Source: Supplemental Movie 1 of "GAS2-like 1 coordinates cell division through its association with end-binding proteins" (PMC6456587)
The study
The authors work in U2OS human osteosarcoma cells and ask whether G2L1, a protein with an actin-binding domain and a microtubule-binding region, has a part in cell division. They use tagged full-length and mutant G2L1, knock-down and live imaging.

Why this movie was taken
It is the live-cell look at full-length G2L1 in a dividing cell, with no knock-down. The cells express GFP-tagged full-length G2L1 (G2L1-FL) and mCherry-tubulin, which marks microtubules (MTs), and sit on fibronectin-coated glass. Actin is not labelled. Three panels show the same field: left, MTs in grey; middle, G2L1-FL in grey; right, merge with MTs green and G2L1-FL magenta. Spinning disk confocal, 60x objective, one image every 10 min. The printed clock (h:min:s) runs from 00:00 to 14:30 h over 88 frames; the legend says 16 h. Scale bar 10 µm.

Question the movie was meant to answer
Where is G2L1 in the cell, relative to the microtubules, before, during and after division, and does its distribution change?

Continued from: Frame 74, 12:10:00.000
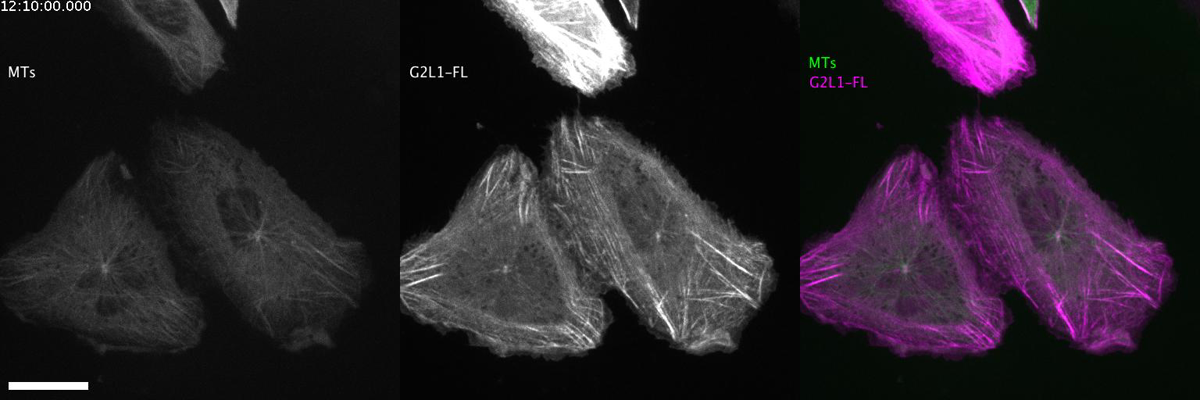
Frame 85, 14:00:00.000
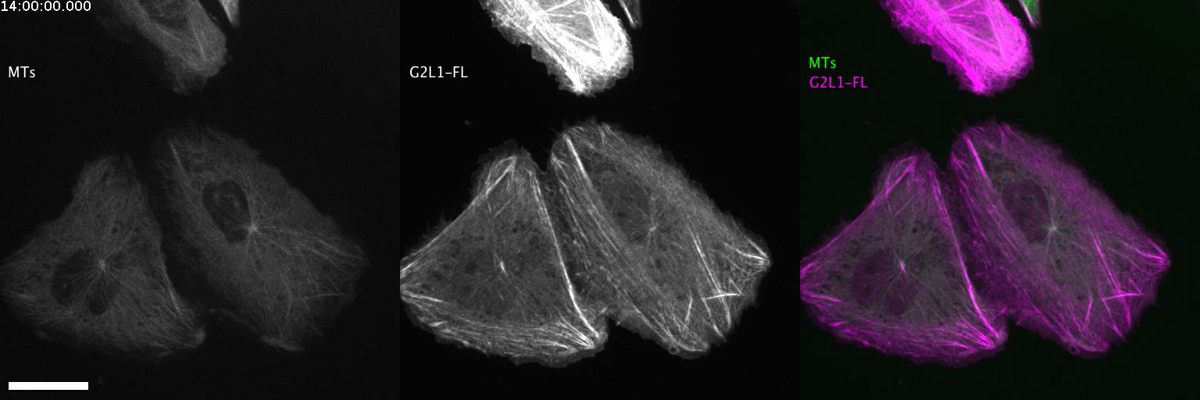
Both daughters stay in interphase, and the sister gathers its contractile fibres onto its margins. Its flank facing the first daughter holds only a hazy band of fine G2L1 fibres until about 13:00; a continuous bundle emerges by 13:20 and becomes thick and straight by 13:40–14:00. The shorter parallel fibres at its lower end converge on one corner, while the scattered apex fibres give way to edge bundles. This is probably actin being bundled and tensed by myosin between a few strong corner adhesions.

The first daughter loses the crossed fibres in its freed end by about 13:00, and parallel bundles strengthen along its facing flank, brightest at that end by 14:00. The tether to the neighbour is gone.

Around the sister's centrosome, G2L1 rays recur and the focus elongates into a bright short segment by 14:00, probably a centrosome-proximal microtubule stretch, though focus may contribute. In the first daughter the rays stay faint. Actin-like bundles therefore remain G2L1's main site, much as before division.

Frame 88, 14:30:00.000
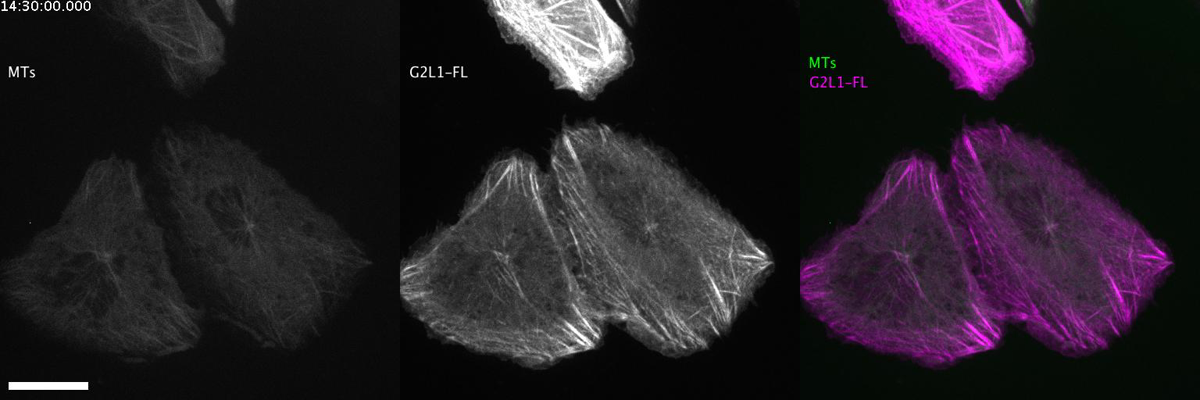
The sister redistributes its contractile load from one long edge to its corners. The bundle along its flank facing the first daughter stays straight and continuous at 14:10, then weakens through its middle by 14:20. By 14:30 shorter G2L1 fibres fan from the apex and thicker ones converge on the lower corner, probably actin bundles shortening or splitting between adhesions. The first daughter's long parallel bundles likewise break into shorter strands, and those at its far corner gather toward the tip.

Below the sister's centrosome, a few straight G2L1 rays lengthen along microtubules by 14:20–14:30, and a small G2L1 aster sharpens in the first daughter. The nuclear shadows blur meanwhile, so focus may have moved nearer the glass; tubulin dimming need not mean microtubule loss.

Overall, G2L1 occupies mainly actin-like bundles and ruffles before and after division, with persistent centrosomal foci, a small spot at the bridge's waist until the microtubule link was lost, and association with a few microtubules, easier to see in the daughters. Its spindle and furrow distribution remains unanswered here.

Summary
Dividing U2OS cells dismantle their adhesive, contractile interphase architecture, separate and rebuild it in two daughters. Until 02:40 the mother remodels its ruffles and G2L1-marked, probably actin-rich bundles while two microtubule asters persist. It changes from elongated to disc-shaped, then rounds at 02:50–03:00, leaving G2L1-positive retraction fibres. Known mitotic mechanisms, Cdk1-driven adhesion loss and RhoA–myosin cortical stiffening, probably drive this. The spindle and furrow are not visible.

Blebbing daughters touch down at 03:50 and spread from 04:00, rebuilding centrosome-centred arrays and a peripheral bundle network. A bridge with bundled microtubules is evident from 04:40 and thins. By 09:20 its sister-side arm no longer reads as a bundle, and the other arm goes between 09:40 and 10:00, consistent with abscission; a short remnant lingers until about 11:10. Meanwhile short G2L1 fibres repeatedly become long bundles, which weaken and reform along other edges, as expected when myosin tension is redistributed between adhesions. The first daughter parts from its neighbour by 11:20. By 14:30 the daughters are polygonal interphase cells with bundles gathered at their corners.

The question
Partly. Before division (00:00–02:40), G2L1 lies mainly on stress-fibre-like bundles and ruffles, often where microtubules are sparse, with small centrosomal foci. During rounding (03:00) it appears diffuse in the body and on retraction fibres; spindle and furrow localisation cannot be judged. In late cytokinesis G2L1 gathers at the bridge's waist: two spots flank it at 05:10–05:20, and a smaller spot stays within about 1 µm of it until 09:10, fading as the link fails. This supports midbody localisation, although local actin could contribute. After division, bundles dominate again, centrosomal foci persist, and rays along a few microtubules (05:00, 08:20–11:00, 14:30) are clearer than in the mother. Distribution therefore changes, but actin identity is inferred, focus varies, and this is one division of overexpressing cells.

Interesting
1. G2L1 marks only a few microtubules near the daughters' centrosomes. Most rays are brief, but one in the sister lasts from 08:20 to 11:00. Purified full-length G2L1 is autoinhibited until it binds actin and microtubules together [PMC6831992], so marked microtubules may be those meeting actin, or stable ones. Confidence is moderate for selectivity, low for timing because focus shifts. Test with fast z-stacks, an actin label, acetylated-tubulin staining and microtubule-binding mutants.

2. The mother's two G2L1-positive asters are already about 10 µm apart roughly three hours before rounding and narrow to about 7 µm at 02:40; separation in U2OS late G2 is known to be reversible [PMC7262599]. After division, the sister's G2L1 focus splits into two spots up to about 2 µm apart (05:50–06:40) and rejoins. This could be normal centriole behaviour, or splitting promoted by excess G2L1, which other work links to centrosome dynamics. Confidence is moderate that they are centrosomes and centrioles, low for cause. Test with centrin and PCNA markers, expression titration and actin-binding mutants.

3. The microtubule bridge lasts about five hours after respreading, bending while the daughters spread and severing only after it straightens. In HeLa cells, high bridge tension inhibits abscission [PMC9730121], so a slack bridge surviving for hours is unexpected; the persistent G2L1 at its waist might affect severing. Persistence is clear; whether it is abnormal is not. Compare GFP controls, knock-down and rescue across many divisions, with CHMP4B and membrane markers, plus laser cutting to measure tension.

